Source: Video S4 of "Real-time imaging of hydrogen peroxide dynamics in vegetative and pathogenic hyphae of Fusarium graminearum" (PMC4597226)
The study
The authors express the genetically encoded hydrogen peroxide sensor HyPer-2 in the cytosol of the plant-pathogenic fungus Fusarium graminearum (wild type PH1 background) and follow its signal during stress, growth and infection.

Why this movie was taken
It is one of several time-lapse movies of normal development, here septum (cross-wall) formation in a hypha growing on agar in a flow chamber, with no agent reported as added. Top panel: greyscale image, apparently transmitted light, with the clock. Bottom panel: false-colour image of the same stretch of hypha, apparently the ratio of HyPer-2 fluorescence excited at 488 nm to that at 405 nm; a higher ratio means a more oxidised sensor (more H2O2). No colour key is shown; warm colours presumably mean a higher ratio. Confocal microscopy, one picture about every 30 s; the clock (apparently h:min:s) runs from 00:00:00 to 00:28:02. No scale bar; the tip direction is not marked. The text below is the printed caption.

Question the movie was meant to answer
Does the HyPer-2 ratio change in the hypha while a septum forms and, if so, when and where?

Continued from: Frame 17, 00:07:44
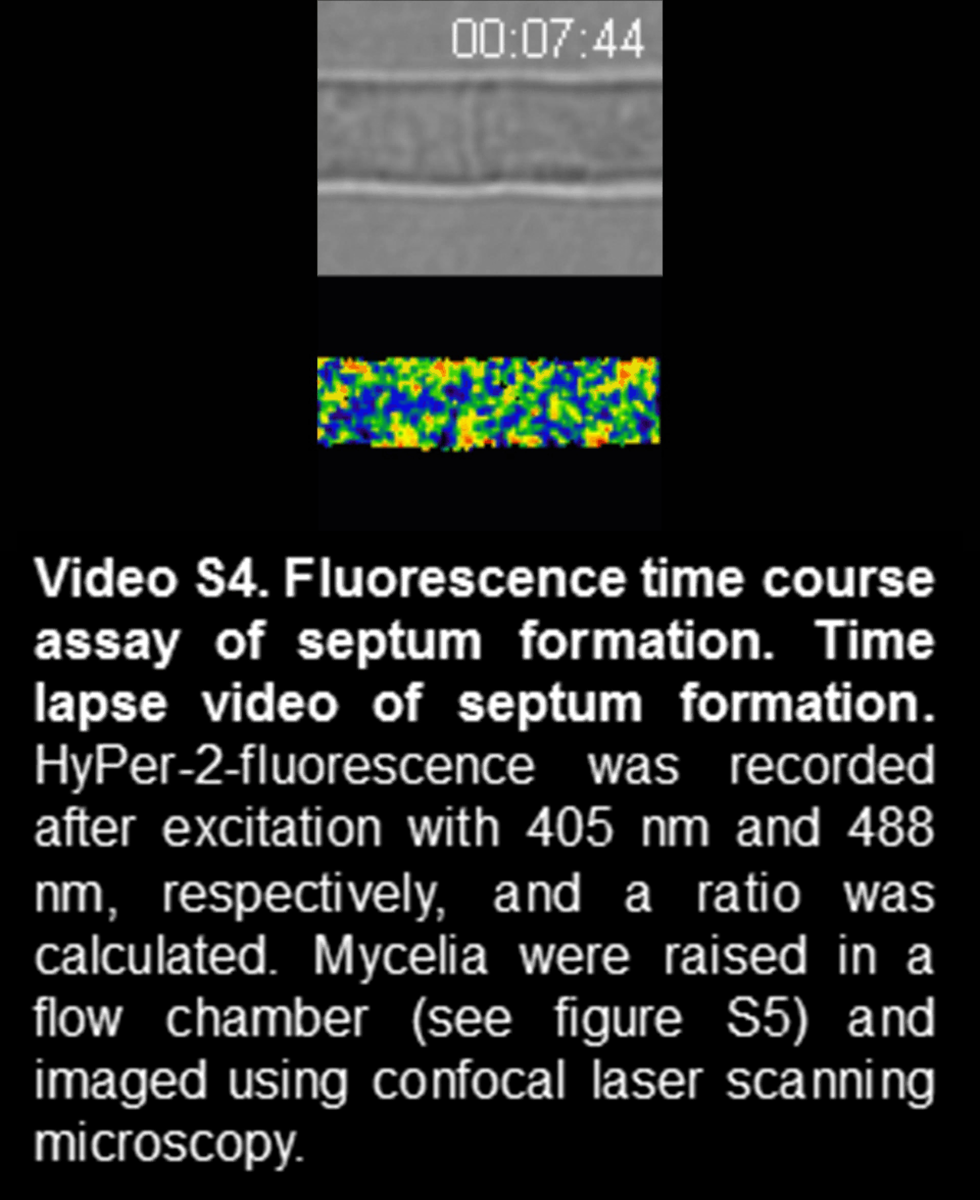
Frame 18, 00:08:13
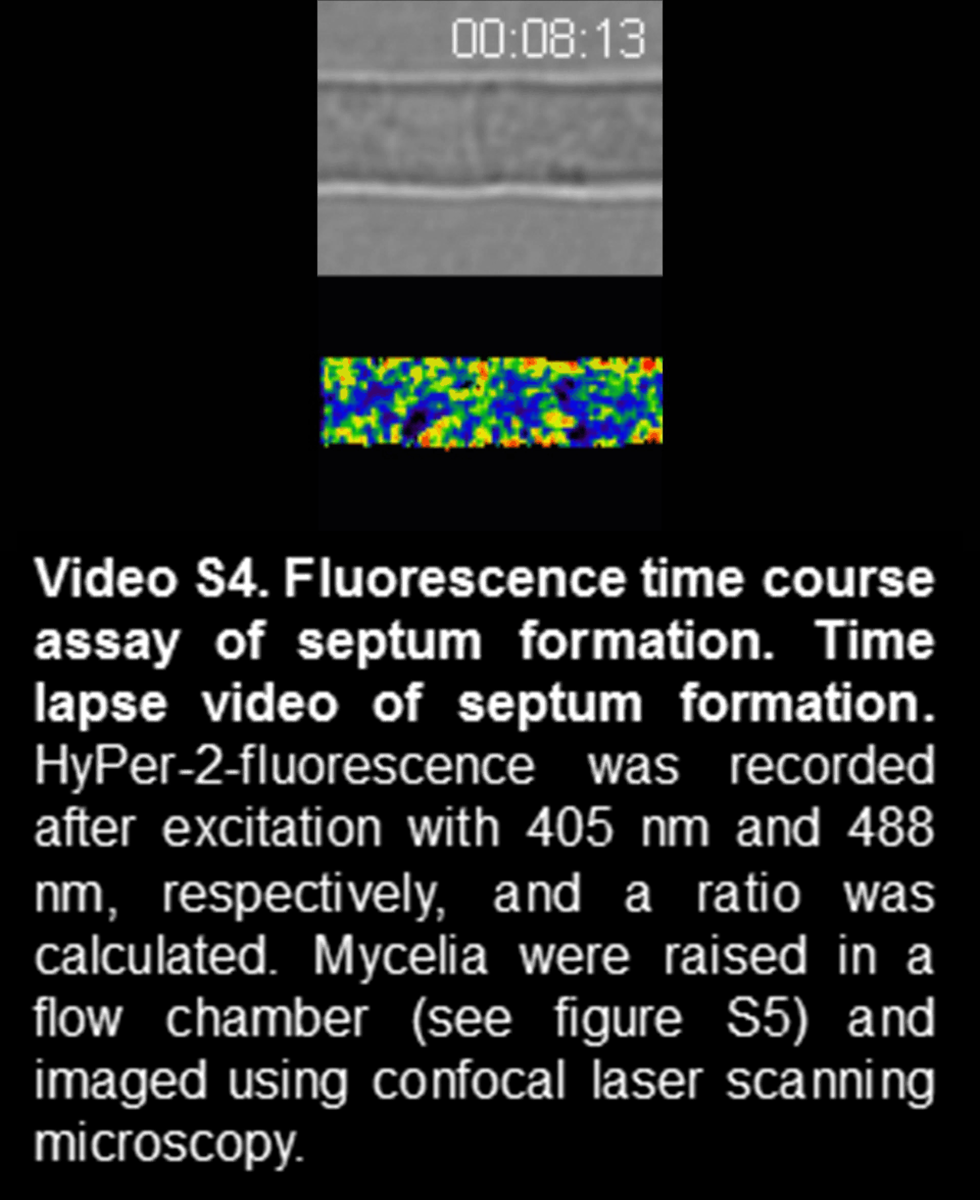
The hypha is holding its young septum in place. The transverse line still spans mid-hypha beside the wall bend and looks a little less crisp than 30 s ago, but its contrast with the darker strip beside it has not fallen. This interval therefore shows a stable, anchored structure, with no sign of wall being removed and no measurable closure.

Further along, the low, elongated material at the cortex has gathered into a compact dark clump standing slightly further into the cytoplasm. Organelles there are probably clustering again or changing shape, and nothing shows them supplying the septum.

HyPer-2 has lost the raised patch beside the bend. A faint, patchy high-ratio line now runs across the hypha at the septum for the first time, with lower values on the clump side. One image cannot show whether it is local peroxide, a pH rise, or an edge effect where new wall excludes the sensor. A low-ratio patch with dropouts lies close to the clump, which would fit an organelle displacing cytosolic sensor, but a similar patch on the other side of the septum has no obvious matching body. The dropouts shade into the lowest ratios, so they may simply be ratios at the bottom of the display rather than missing sensor.

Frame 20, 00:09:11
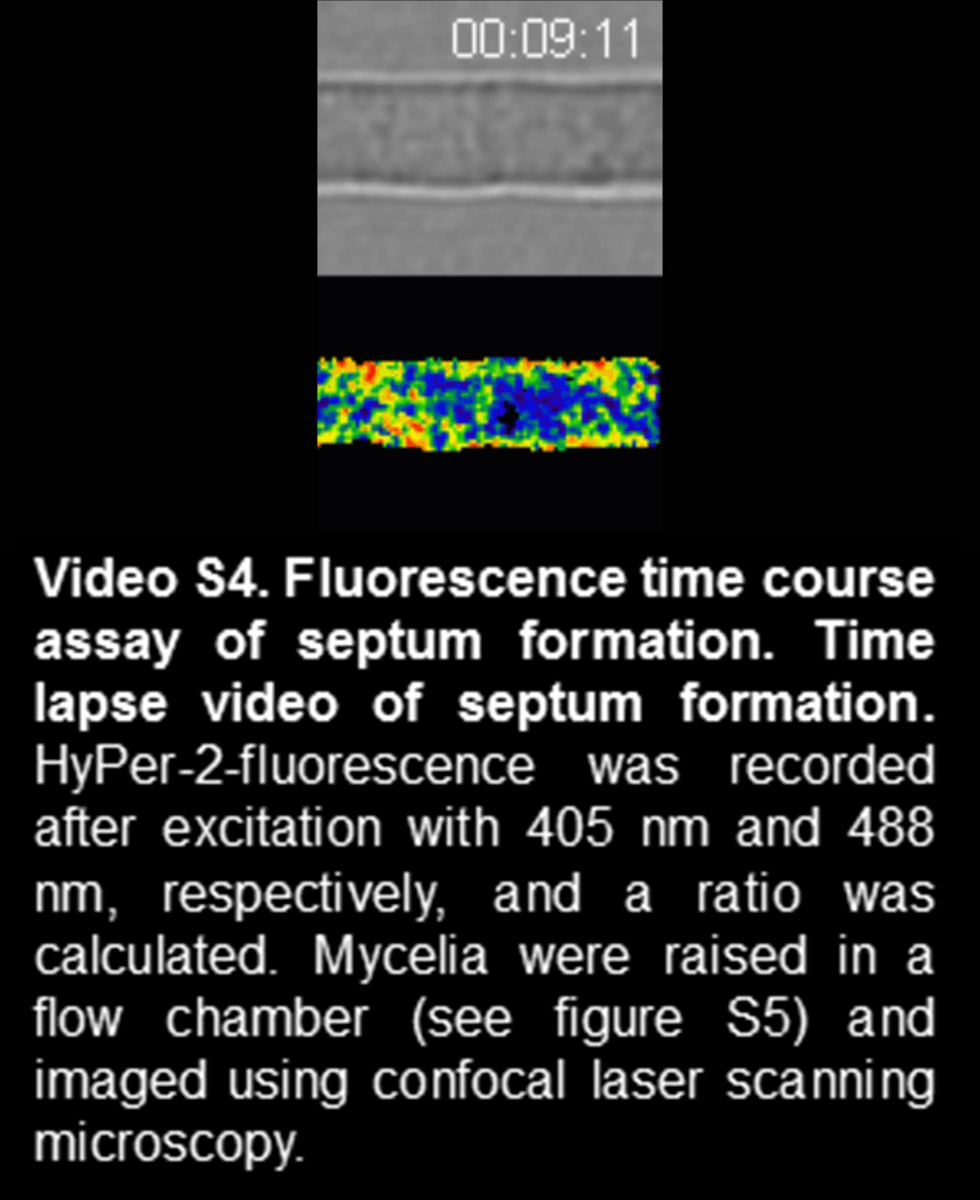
The hypha is adding to its young septum. A second bright line has emerged on the clump side, parallel to the first and about two-fifths of a hyphal width from it, with a darker strip between. These parallel lines are probably optical fringes on the two sides of one plate, so the septum now has two recognisable faces rather than a single broken line. Contrast in the middle of the hypha, which had lagged behind that near the side walls, caught up at about 00:08:42. That order is what inward growth from the walls would give, though it barely exceeds the background of moving granules. Whether the centre is open remains unresolved.

Organelles at the cortex are still moving. The compact clump shifted about a quarter of a hyphal width further from the septum and loosened, extending into the cytoplasm.

HyPer-2 keeps a faint high-ratio line at the septum in these images and, by 00:09:11, shows a broad low-ratio zone with a dropout beside it on the clump side, while ratios across the septum have risen. A difference in peroxide or pH between the two sides, organelles displacing cytosol, or noise could explain this zone, which is new. High ratios near the far end across the septum and a brief margin patch at 00:08:42 on the clump side show that high values are not confined to the septum.

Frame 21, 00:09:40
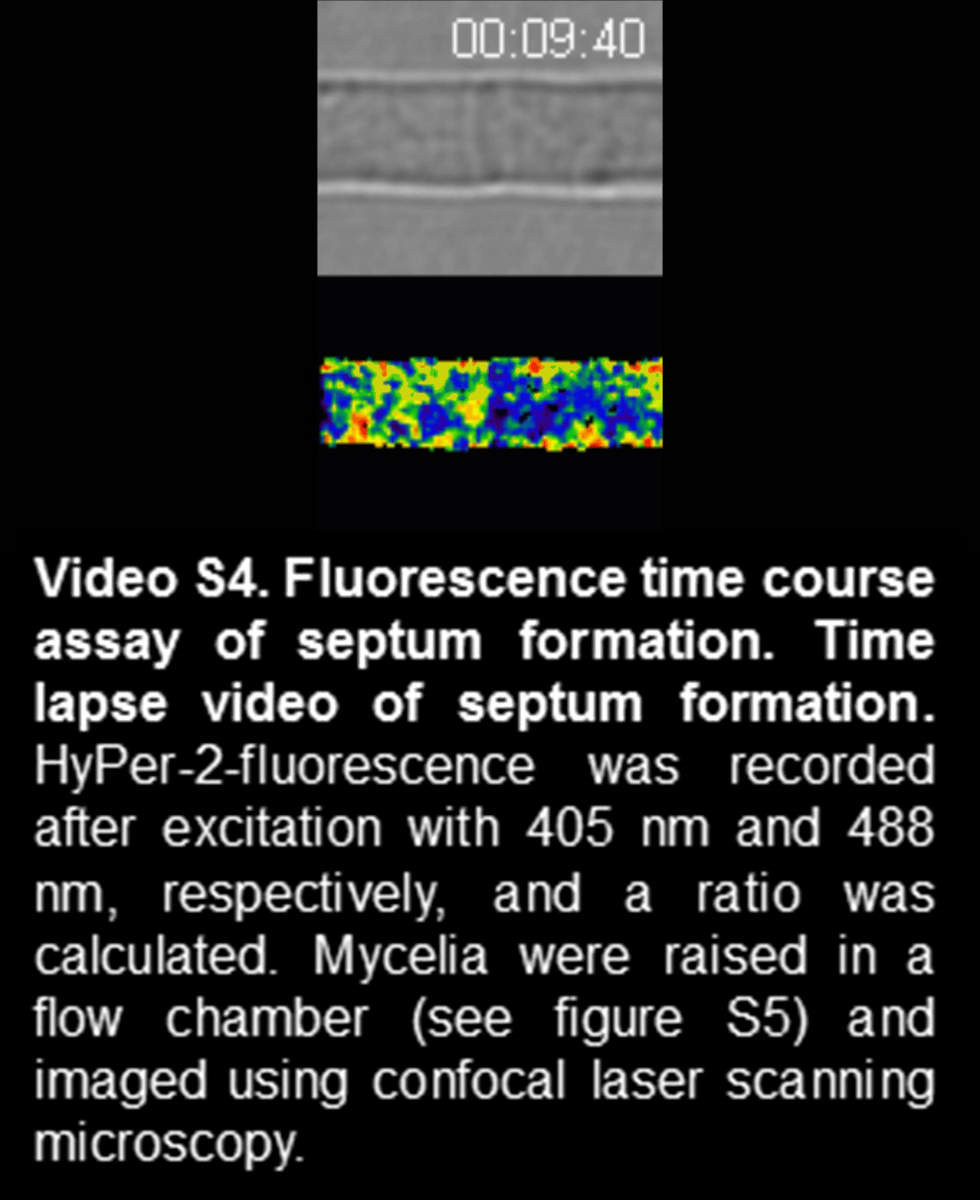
The hypha's young septum keeps both faces: the two pale lines and the darker strip between them remain in the same place beside the bend, with about the same contrast as 30 s ago. This shows an anchored structure being maintained. It does not show that more wall was added or that the centre closed.

The cortical clump has stopped travelling and drawn back against the side wall, so its extension into the cytoplasm was brief.

HyPer-2 now changes fairly abruptly at the septum. The low-ratio zone on the clump side has persisted and gained a sharper edge, while intermediate-to-high ratios lie on the other side. Restricted exchange across a narrowing opening could let the two sides hold different peroxide or pH levels, but an open pore should allow rapid mixing. The single large dropout has given way to several small ones. These dropouts shade into the lowest ratios, so they could be ratios below the display range as easily as displaced sensor. The step needs to persist before it counts as compartmentalisation.

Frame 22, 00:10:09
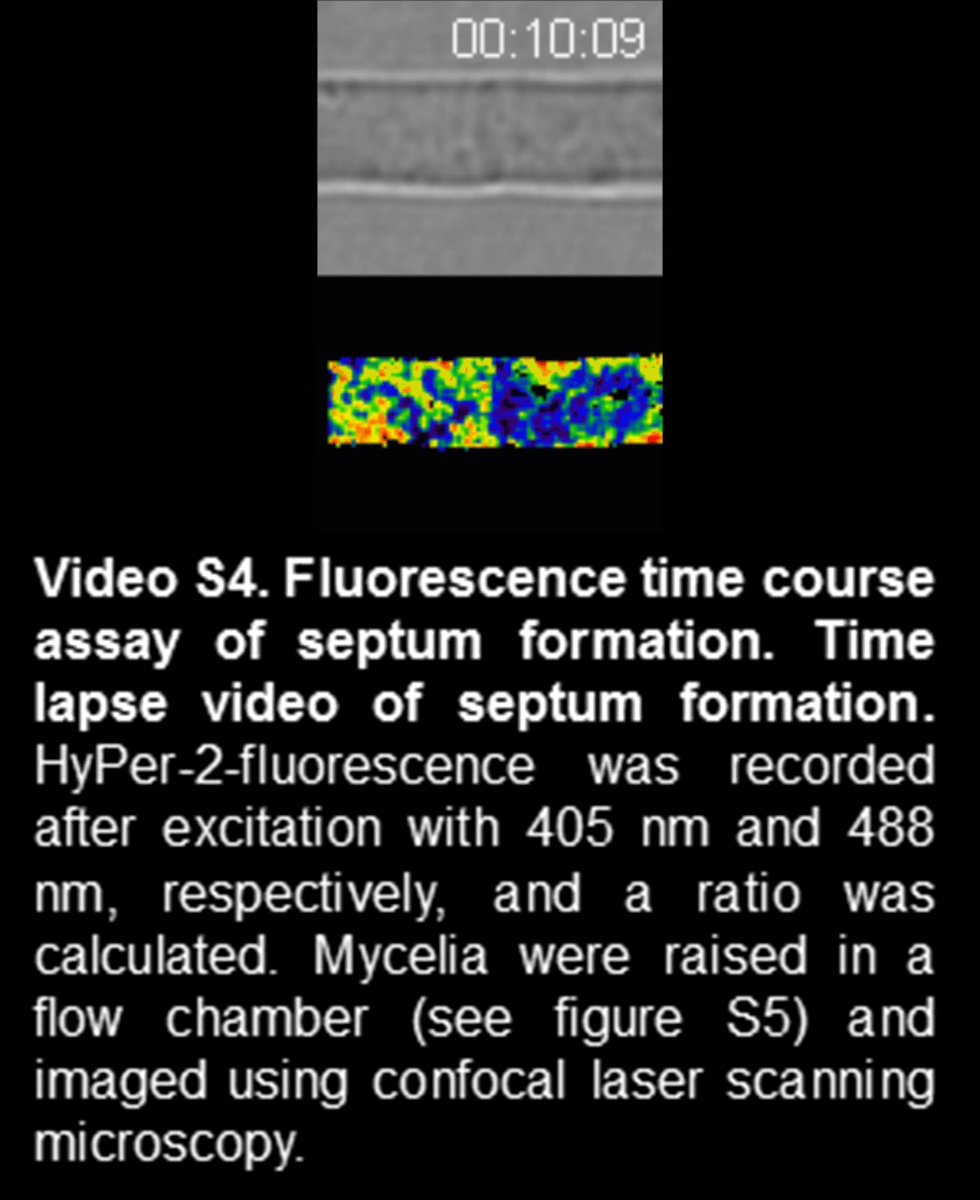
The hypha may now be holding two different redox or pH states on either side of its young septum. HyPer-2 keeps its low-ratio zone on the clump side for a third image, and the boundary is now straight and transverse, reaching almost from wall to wall. Its small offset from the previous image follows a shift in the ratio panel's framing, so it probably stays at the septum. A soluble cytosolic sensor should mix over such short distances within seconds, so a step lasting about a minute would fit a narrowed or partly blocked opening. This modestly strengthens compartmentalisation, without proving closure.

Weak fluorescence remains a serious alternative: dropouts within the low zone have enlarged, perhaps because vacuoles exclude sensor, or because ratios there fall below the display range, and low ratios also occur near one wall across the septum. The broad step is a drop on the clump side; a narrow high-ratio edge at the septum is again present on the other side.

The septum's paired lines are still in place and only slightly less contrasted than 30 s ago, as passing granules could cause. The cortical clump stays put but is fainter.

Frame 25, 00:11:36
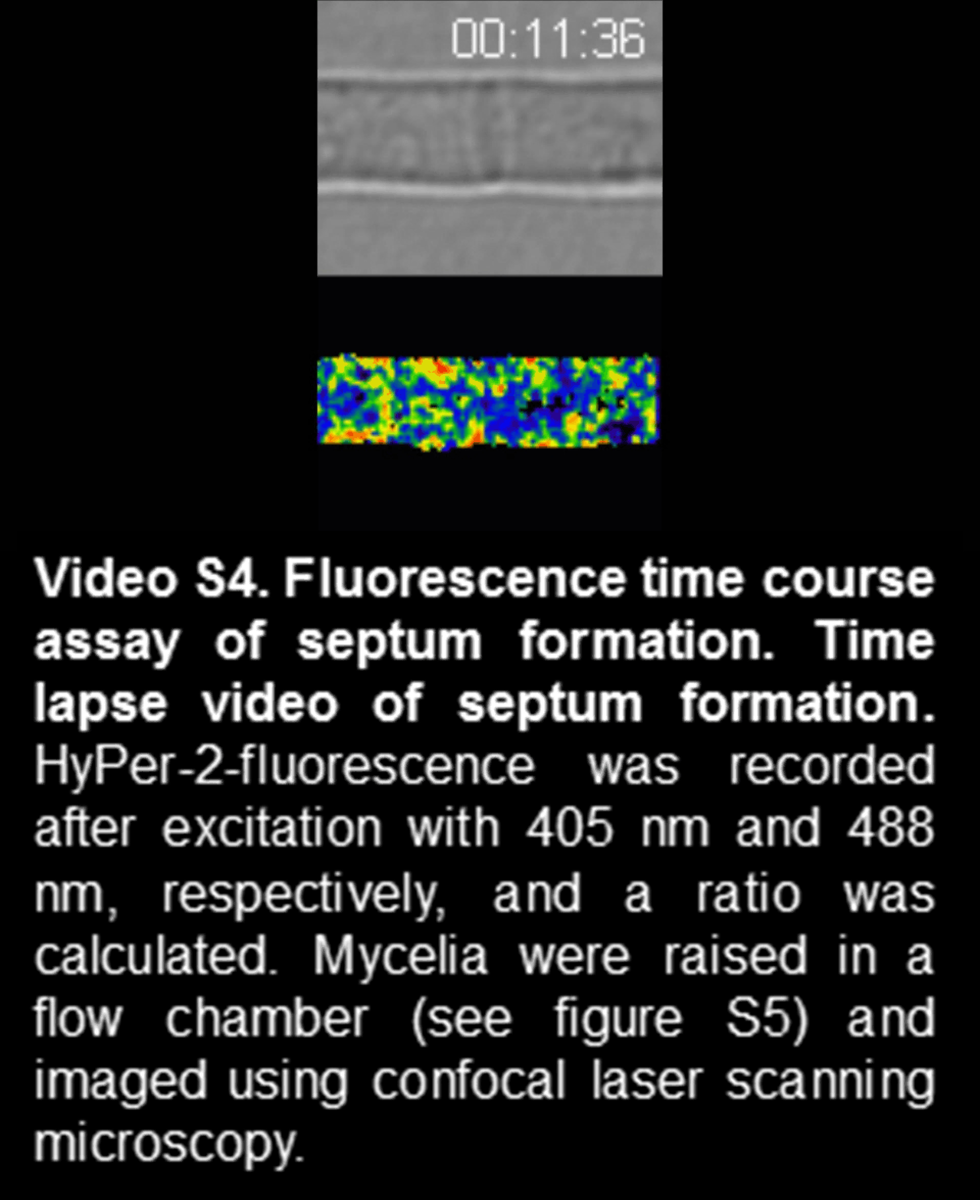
The hypha's young septum is strengthening: the dark strip between its two pale faces has deepened since 00:10:09 and now runs nearly from wall to wall beside the bend, in the same place as before. This supports an anchored cross-wall gaining material, but whether its centre has closed is still unresolved.

HyPer-2 formed a narrow, nearly wall-to-wall high-ratio line at the septum, present at 00:10:38 and sharpest at 00:11:07, with a thin low-ratio strip beside it on the clump side; both were lost at 00:11:36. A peroxide or pH rise at the new membrane is possible. However, paired high and low edges can arise where the septum excludes sensor and the two excitation images are slightly misaligned, and the ratio panel's framing shifted as the line vanished.

The broad step between the two sides has also softened, but by no more than single images scattered before the septum existed, and the clump side is still the lower one. My compartmentalisation reading is neither strengthened nor refuted.

The cortical material has moved about a third of a hyphal width further from the septum and is again a dark, elongated patch, matched by a low-ratio patch with dropouts, which fits organelles displacing sensor. Rounded, probably vacuolar bodies appear across the septum.

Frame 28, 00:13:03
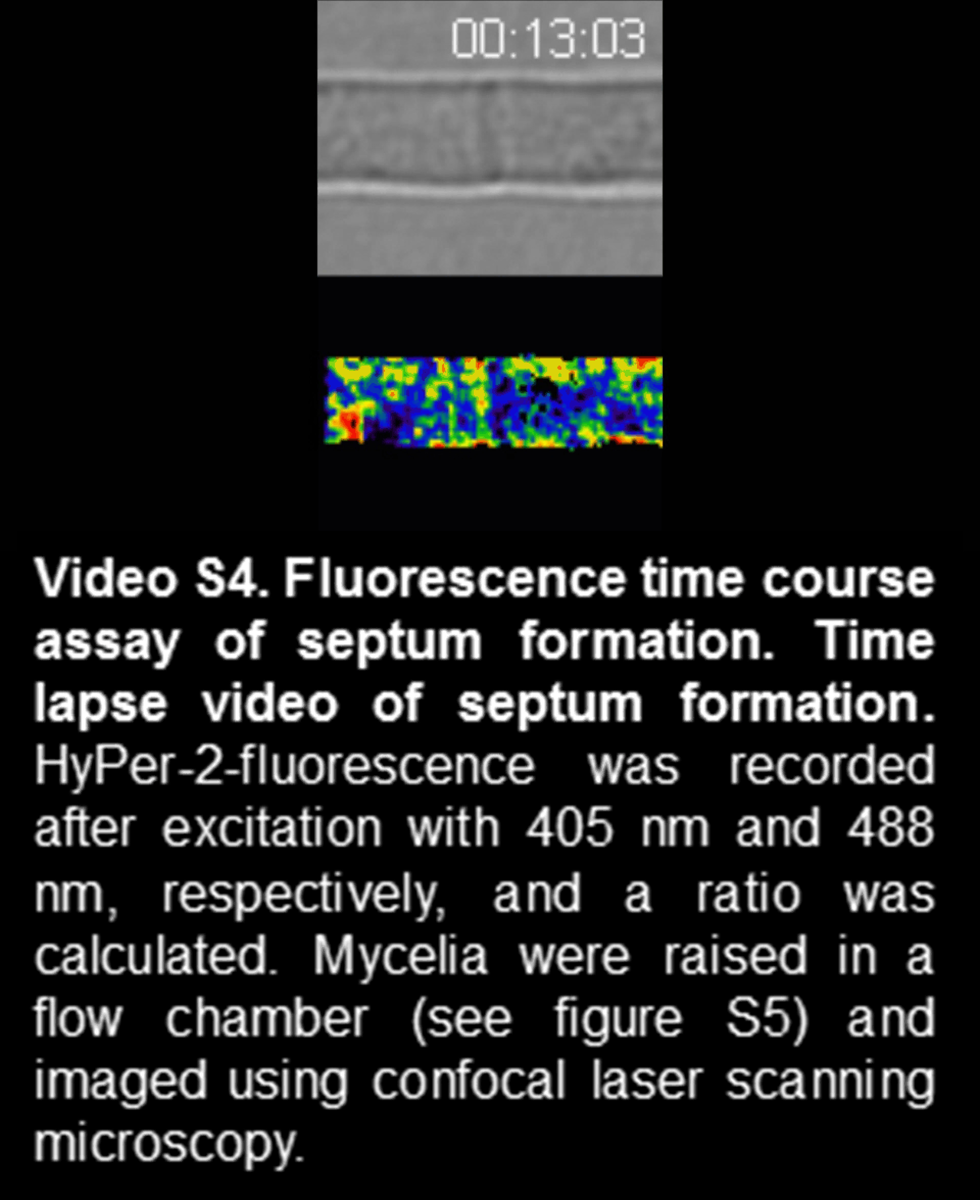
The hypha's young septum is holding position and stays visible throughout this interval as two pale lines with a dark core, gaining a little more contrast. This is expected of an anchored, maturing cross-wall. Whether a central pore remains open is still unresolved.

HyPer-2 again shows a low-ratio zone on the clump side, as it has on average since 00:09:11, and from 00:12:34 its straight edge coincides with the septum despite shifts in the ratio panel's framing. That supports restricted exchange. However, the zone extends only about one hyphal width before ratios rise again with no wall between, so a sealed compartment alone cannot explain it. Organelles crowding the septum and displacing sensor, perhaps vacuoles, would fit its changing dropouts.

The thin high-ratio line at the septum has also returned, clear at 00:12:34 and 00:13:03 with a very low strip immediately beside it. It has now appeared in most images since 00:08:13, always at the septum and always with the low strip on the clump side, so it is a recurring feature rather than a flicker. Peroxide or pH at the new membrane could cause it, as could misaligned excitation images at a sensor-free wall.

The cortical clump was still dark at 00:12:05 without its earlier matching dropout, weakening that link, and has since loosened, faded and shifted back toward the septum.

